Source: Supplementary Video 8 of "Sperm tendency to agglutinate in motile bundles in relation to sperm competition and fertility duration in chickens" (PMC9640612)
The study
The authors compare semen of two Egyptian chicken strains, Sharkasi (naked neck) and Dandarawi (normally feathered). They examine how sperm behave and associate with one another, sperm movement and dimensions, sperm competition after insemination with mixed semen, and how long hens stay fertile.

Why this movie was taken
It belongs to a dilution series in which semen of both strains was extended with Lake and Ravie diluent from 1:1 to 1:200 (v:v). The text links this video to Dandarawi semen at about 1:40; the caption itself gives only the number. It is a single phase contrast view of live sperm, with no stain or fluorescent marker, so brightness and colour report no molecule. The optics were an Optika XDS-3 inverted microscope. Whether the sample is on a plain slide or in a flow channel, the magnification, the scale and the real timing are not stated for this clip; no clock or scale bar is visible in the frames supplied. The file ends on a video-editing software logo, which is not data.

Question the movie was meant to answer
How are Dandarawi sperm arranged, and how do they move, at this dilution?

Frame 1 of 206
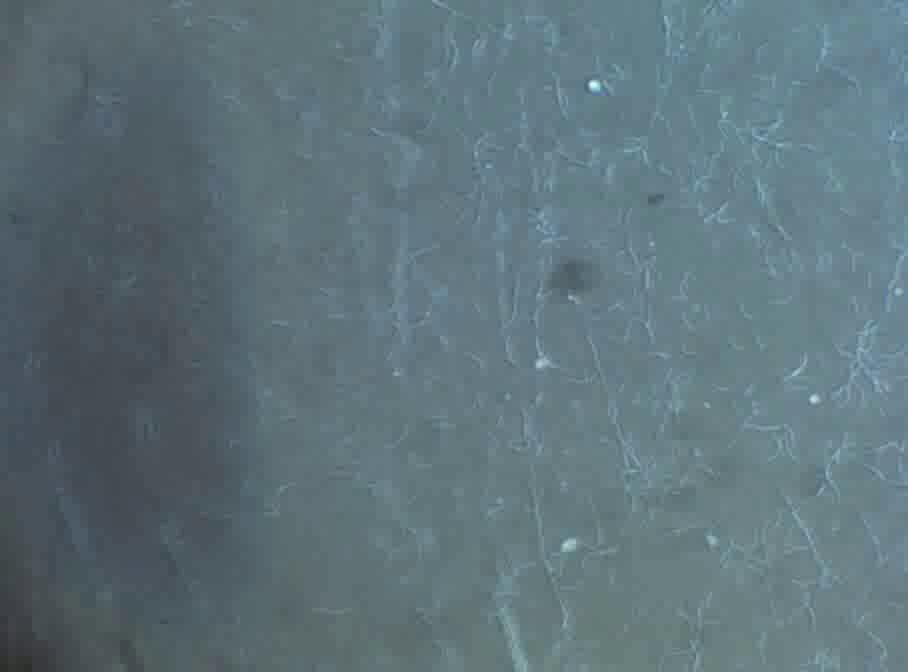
Rooster sperm are built as threads: from other work, a slim, slightly curved head with a small acrosome, a short mitochondrial midpiece, and a long flagellum whose dynein-driven bending pushes the cell forward. In the hen, swimming helps them reach and remain in the sperm storage tubules, where they can survive for days to weeks. Semen is normally very crowded, so neighbouring cells collide and can align. Lake and Ravie diluent spaces them out in a buffered salt medium, and this clip asks whether Dandarawi sperm still associate at about 1:40, and how they move.

At this moment the sperm are neither a dense mass nor fully dispersed. Short, curved single threads lie between long strands that share roughly one axis, and several branching or star-shaped tufts gather many threads at a common centre. The strands extend well beyond the lone threads, so they probably contain several sperm joined or lying along one another. Adhesion between cells, a shared mucus or debris core, or alignment by fluid flow could each produce this. The few bright round bodies are unidentified, perhaps other cells or droplets. One still cannot show beating or swimming, and the shaded, blurred side cannot be read as sperm-free.

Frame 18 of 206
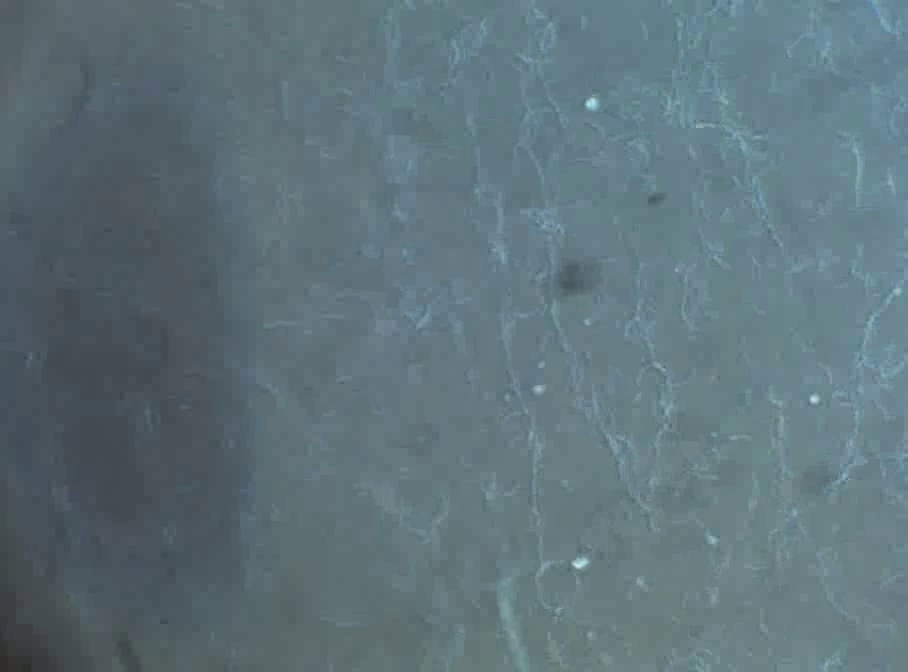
Dandarawi sperm are gathering into longer, more continuous strands, and these associations are remodelled rather than fixed. The star-shaped tuft on the well-lit side loses its radiating arms and is drawn into one long strand, while strands in the middle of the field lengthen and branch. Such rapid reshaping weakens the idea of tufts held rigidly around a solid core; loose contacts, probably side-by-side adhesion or mucus, fit better. Heavy compression blanks out faint single threads in this stretch, so the joining of weak strands is less certain than the change in the tuft, and the number of lone sperm cannot be judged.

What powers it is less clear. Several round bodies shift a short way along the strand axis, yet others stay put, perhaps stuck to the glass. One moves early, then stalls and wavers sideways. Steady bulk flow alone would not readily explain this; swimming sperm may be jostling the bodies. Still, weak drift could pull anchored sperm into line, and hydrodynamic alignment of swimmers could add to it. Individual flagellar beats are not resolved, so swimming remains an inference.

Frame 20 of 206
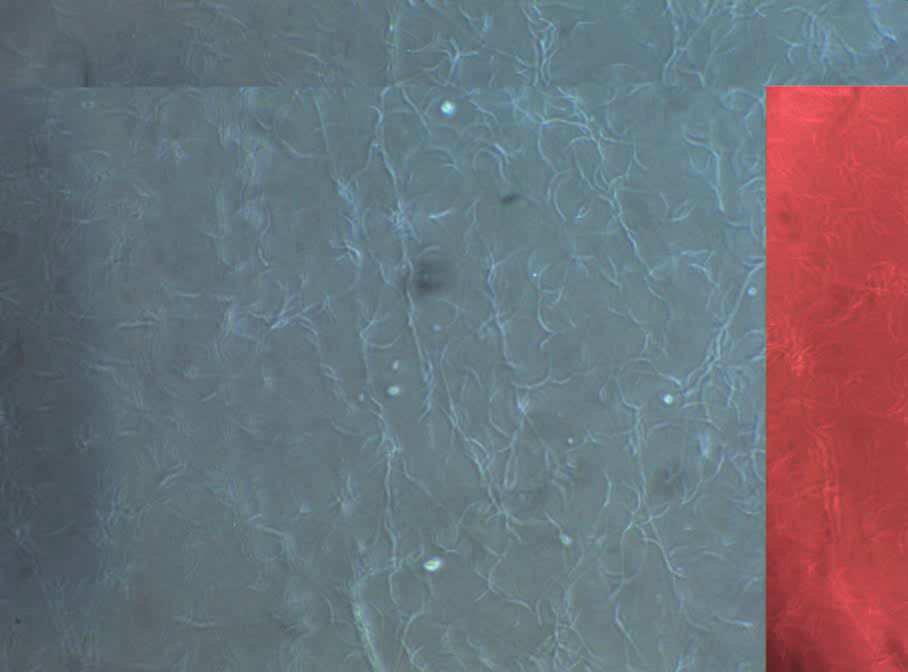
The sperm keep the same arrangement over this brief step, and a clearer view shows how it is built. The strands are loose bundles: several slender threads run side by side, separate and rejoin, and splay outward at branch points, most clearly in the thick cord beside a round body. That supports the lateral association suggested earlier, though adhesion, mucus and simple entanglement remain possible. In Sharkasi chickens, whose sperm also form thread-like bundles, tails wrap around one another and an adhesive substance coats the cells (PMC9338266); whether Dandarawi bundles are held the same way is not shown here.

The sideways jump is not swimming or flow, because strands, round bodies and the dark out-of-focus specks shift together while the top strip stays in place; this and the tinted patch are a video fault.

Many curved single threads, likely individual sperm, lie between the bundles, where compression had hidden them. At this dilution, bundled and separate sperm coexist; beating and swimming still cannot be judged.

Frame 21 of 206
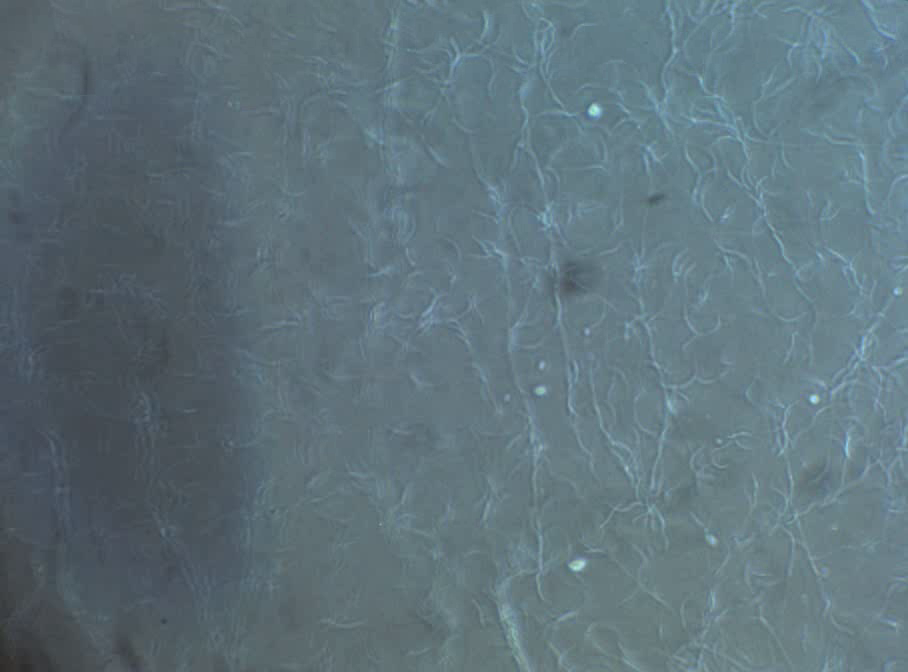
The sperm keep their bundles but not their exact shapes over this step: the longest cords hold their branch points, while curved single threads and the splayed ends of bundles bend and shift slightly. The large splayed star where two cords meet shows this well, because its centre stays put as its short arms change direction. The clearly visible round bodies keep their form and hardly move, so the change in the threads is not image noise or carriage by flow; it is probably flagellar bending by sperm that are held in place.

No single cell makes visible headway, and the time between frames is unknown, so swimming speed cannot be judged. The persistence of branch points suggests that bundles do not fall apart from one frame to the next, as expected if cells adhere, share mucus or are entangled; sperm merely crossing in passing would fit less well.

The view returns to its place, confirming that the jump was a video fault. Faint threads and strands also run through the shaded side, so the sperm population extends there, although bundled and separate cells cannot be compared where contrast is poor.

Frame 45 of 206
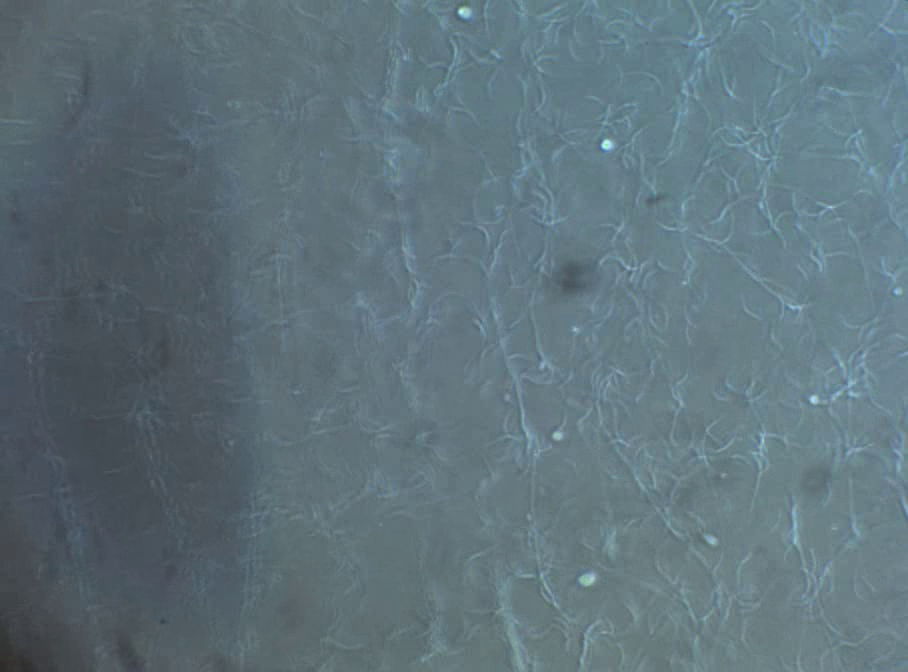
The Dandarawi sperm are continually bending and rebuilding their bundles, so association here is dynamic. Single threads and bundle ends change shape at every frame while round bodies keep theirs, which points to active flagellar bending rather than drift alone. The long branched cords on the well-lit side lose their earlier layout and the star-like tuft below them disperses, while other threads line up into new strands. One slender bundle swings obliquely toward the tuft beside an immobile round body, fraying at its leading end while its upstream end hardly shifts. That tuft stays joined to its body but changes from a branched cord into a star. The granular cord near the lower edge keeps its place and may be stuck to the glass.

Several other round bodies creep the same way along the main strand axis, by unequal distances, so weak drift or pushing by sperm is now likely. The tip of the oblique bundle outpaces the nearest body and crosses that axis, so drift does not readily explain it; sperm beating within a bundle held at one end would. Individual beat cycles still cannot be followed.

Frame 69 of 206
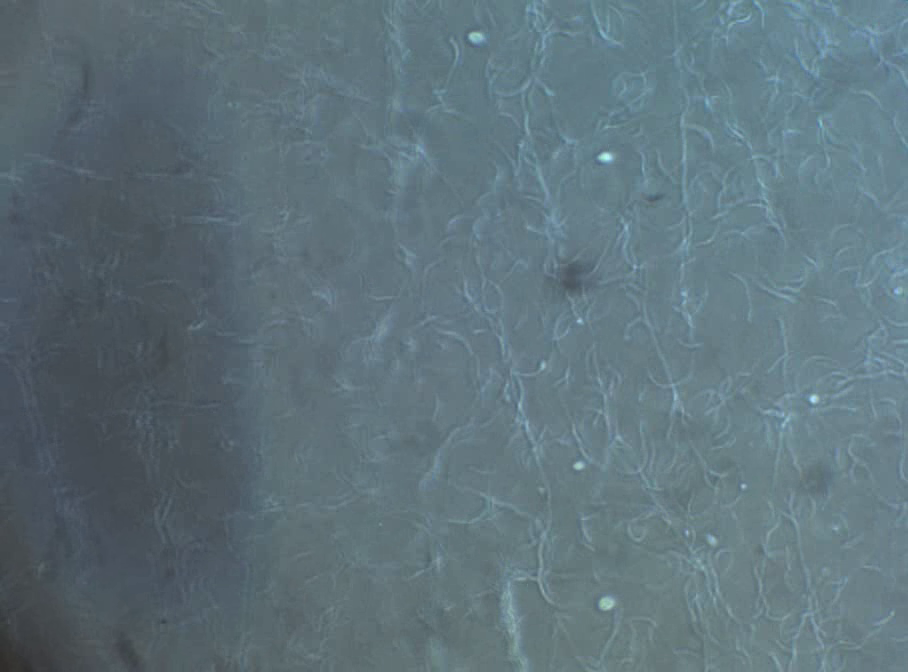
The Dandarawi sperm bundles turn over at different rates: some dissolve while others settle and last. The oblique bundle first reaches the tuft beside the immobile round body and briefly bridges to it; then its upstream part dissolves, leaving short bent threads near the tuft. The bundle was thus able to make a new contact, but the contact did not hold it together. The tuft itself loosens into branches, so only its round body stays fixed. Farther along, a straight bundle with a frayed end appears and then holds its place to the end of the interval, while threads nearby join a second, longer strand lying along the main axis.

Several round bodies keep creeping the same way along that axis, by unequal amounts, as others stay put; the brightest one even backs up for a while before advancing again. Weak drift past strands stuck to the glass at some point would explain both the shared alignment and a splayed free end, although sperm swimming side by side could look similar. Threads keep flexing from frame to frame, but individual beats cannot be followed. Such rapid rearrangement favours weak, reversible contacts.

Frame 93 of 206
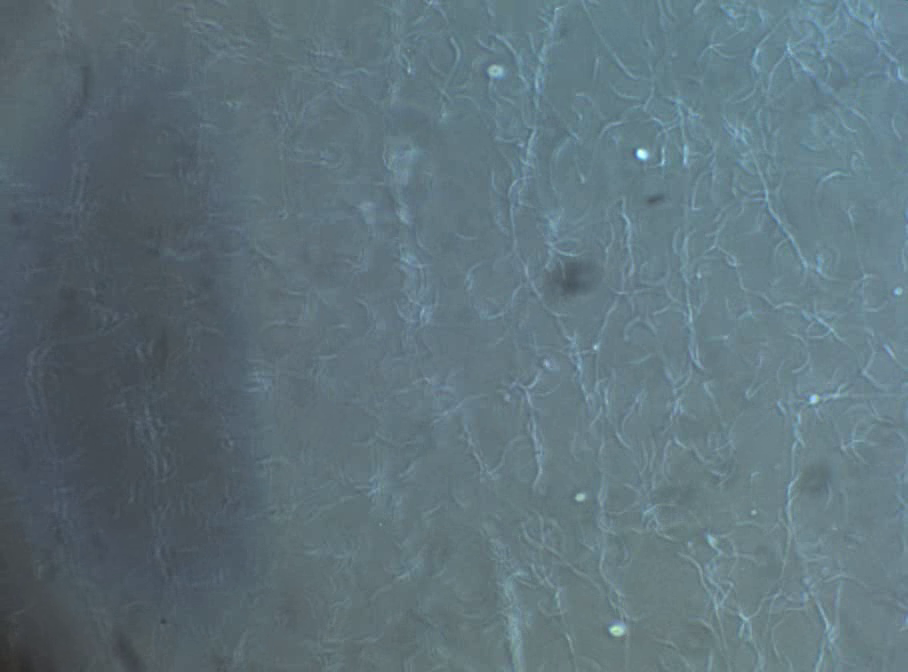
The Dandarawi sperm keep exchanging neighbours inside a persistent network, while weak drift probably carries part of the sample. Five freely moving round bodies now advance by similar amounts along the main strand axis while three others stay fixed, so drift explains this motion better than random pushing. One small body keeps its place at a strand junction as it advances, suggesting that the threads there travel with it or tether it.

Drift is not everything: the brightest body slips sideways early, creeps along the axis, then backs up, with bent threads beside it. Beating sperm may be jostling it, or a stuck thread may be tugging it; beats remain unresolved.

Near the central dark speck, a cord separates into two strands, one leaving a splayed tuft behind. Another strand repeatedly straightens downstream of a fixed body, as drift would align threads held at one end. The frayed bundle I called settled at frame 69 later loosens, so even lasting contacts appear reversible.

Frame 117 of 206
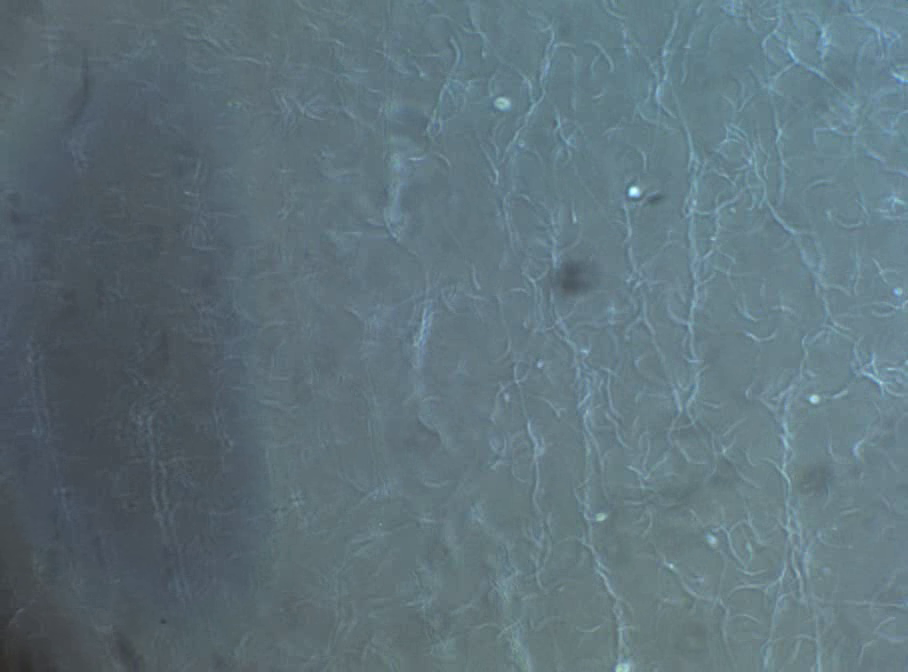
Dandarawi sperm are collecting into longer cords along the drift axis, while weak contacts elsewhere keep giving way. Beside the brightest round body, separate strands join early into a long branched cord that lasts to the end of the interval. Below the central dark speck, shorter pieces become a nearly continuous line. Meanwhile the straight cord on the other side of that body breaks up and is replaced by a looser, bent strand, and a bundle nearer the shaded side comes apart late.

Three round bodies, including the brightest, advance by similar amounts, supporting common drift; a fourth lags and veers toward the new line, and several others stay fixed. The brightest body no longer backs up but still sways sideways, ending at the upstream tip of a strand. Local sperm movement or a tether could explain this.

Drift probably aligns threads and brings their ends together, with adhesion, mucus or entanglement holding them briefly. Sperm swimming may contribute, but neither flagellar beats nor clear independent progress of single cells is resolved.

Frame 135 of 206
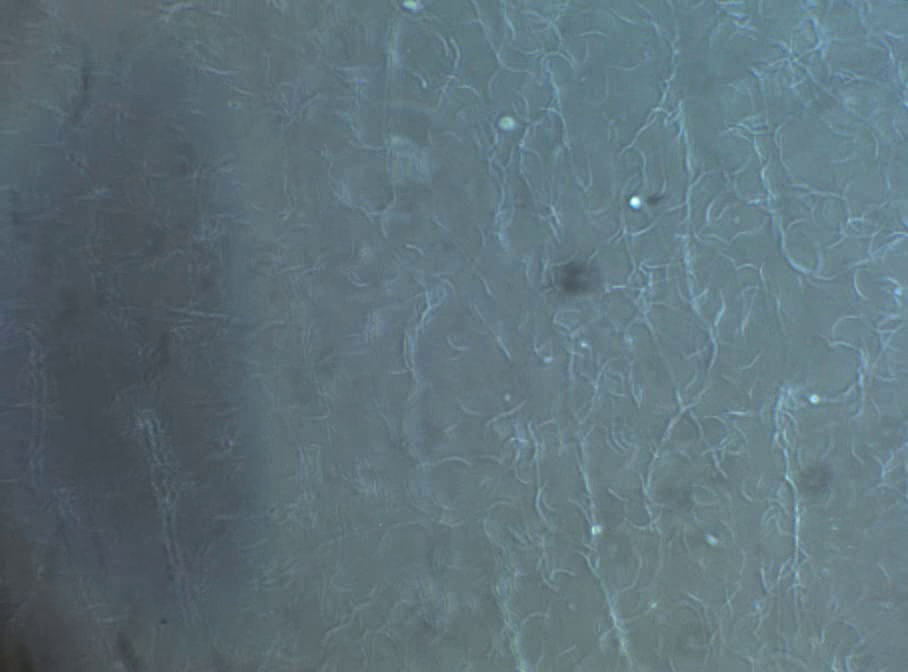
The sperm bundles now behave as strands pinned at a few points, being rebuilt along the rest of their length. The branched cord beside the brightest body breaks up and bends, yet the junction where it meets a neighbouring strand keeps its place while three round bodies continue drifting past. From there, threads gather into a shared stem that lengthens downstream. The splayed cord beside a fixed body also keeps its upstream end and trails along the drift axis. Both fit attachment to the glass, with weak drift straightening the free parts.

Drift alone explains less on the outer, well-lit side: a long cord breaks partway along, and its remaining end progressively hooks sideways across the drift axis. Active sperm could be bending it, or contact with neighbouring threads pulling it; beats are still not resolved.

The nearly continuous line I described below the central dark speck did not last: its upper part loosens into separate, curved threads, while its lower part persists. Contacts therefore remain reversible even between drift-aligned sperm.

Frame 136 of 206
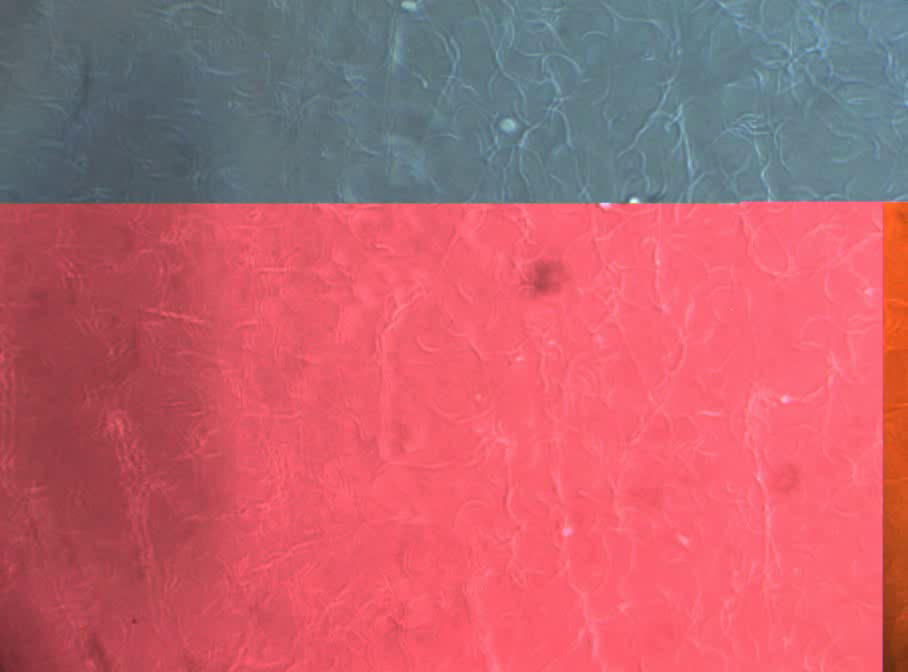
The Dandarawi sperm keep their bundles over this single-frame step, with no wholesale rebuilding, but the threads do not hold perfectly still. The sideways displacement and tint are the same kind of video fault as at frame 20: bundles, round bodies and the out-of-focus speck shift together below a sharp boundary, and the brightest body is duplicated there.

In the undisplaced strip, where the fault cannot mislead, curved threads around the large round body and the arms of the forked bundle bend or shift slightly while the body and the fork keep their places. That fits sperm flexing within contacts that outlast one frame; it does not show which of them are attached to the glass, and no cell makes visible headway.

Allowing for the shift, the hooked outer cord keeps its bend, and the splayed cord keeps its upstream end beside the fixed body. Several separate curved threads, probably individual sperm, lie around the large round body, so bundled and separate cells still coexist. The fainter stem in the tinted region is not by itself evidence of dispersal.

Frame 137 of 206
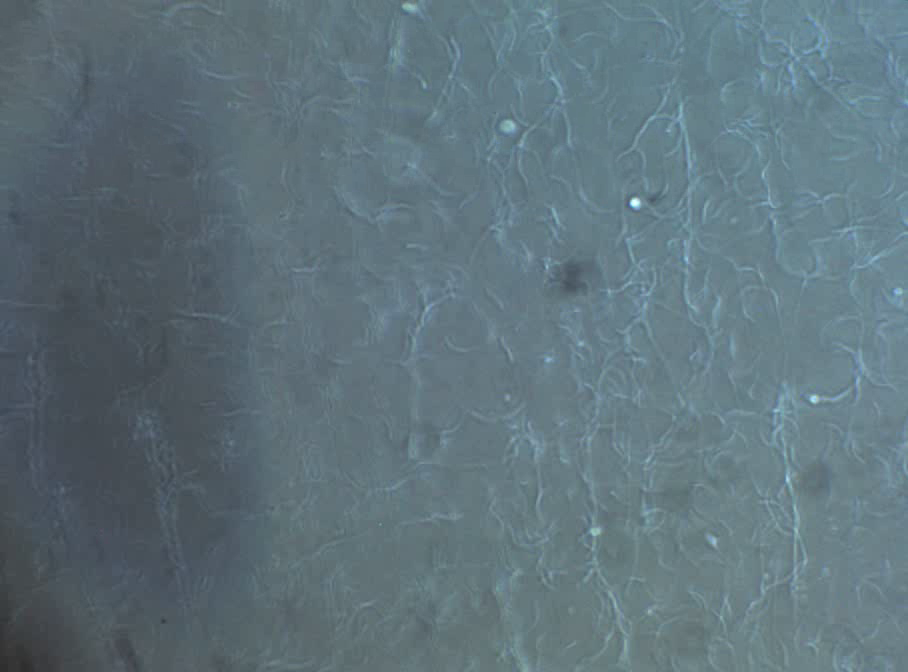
The Dandarawi sperm keep the main layout of their bundles over this single-frame step, while single threads and bundle branches go on flexing slightly. The brightest round body is single again and the cord beside it is continuous for much of its length, so part of its faintness one frame earlier came from the video fault. The shared stem below the Y-shaped junction, however, is still thin and broken now that the tint has gone, so some sperm there have probably loosened.

Once the displacement is allowed for, the forked bundle near the large round body, the bent cord that ends at a small round body on the well-lit side, and the splayed cord below it keep their attachment points. The small body at a strand junction also stays with its strand, consistent with a tether or shared drift, though one frame cannot separate these.

Clear curved threads, probably individual sperm, lie between the bundles, so both states still coexist at this dilution. Most contacts therefore outlast one frame even as the threads bend, but whether adhesion, mucus or entanglement holds them remains open.

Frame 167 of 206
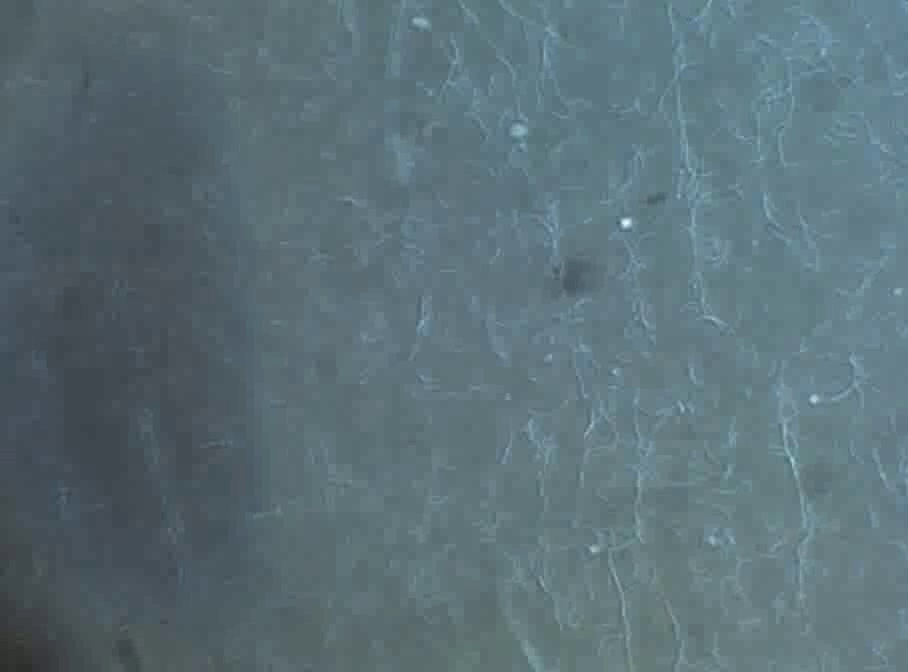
Dandarawi sperm again align into cords along the drift axis while other contacts let go. Between the brightest round body and the splayed cord, curved threads converge on a Y-shaped junction, whose shared stem then lengthens downstream. The cord beside the brightest body first loses its lower part, then bristles with side threads and extends again with a frayed end. The hooked outer cord loses its bend, so that shape was transient. By contrast, the bent cord ending at the small round body, and the upstream end of the splayed cord, keep their places, strengthening the case for local anchoring.

The brightest body advances, swaying one way then the other, and a strand straightens downstream of it, while the large body creeps mainly sideways. Single threads flex from frame to frame in place as the bodies pass, so drift may supply much of the alignment while active bending and tethering add the unequal paths. Individual beat cycles cannot be followed.

The live record ends near frame 155: from frame 156 the picture is a frozen, more heavily compressed copy, so the stillness and missing lone threads after that do not show arrested or lost sperm.

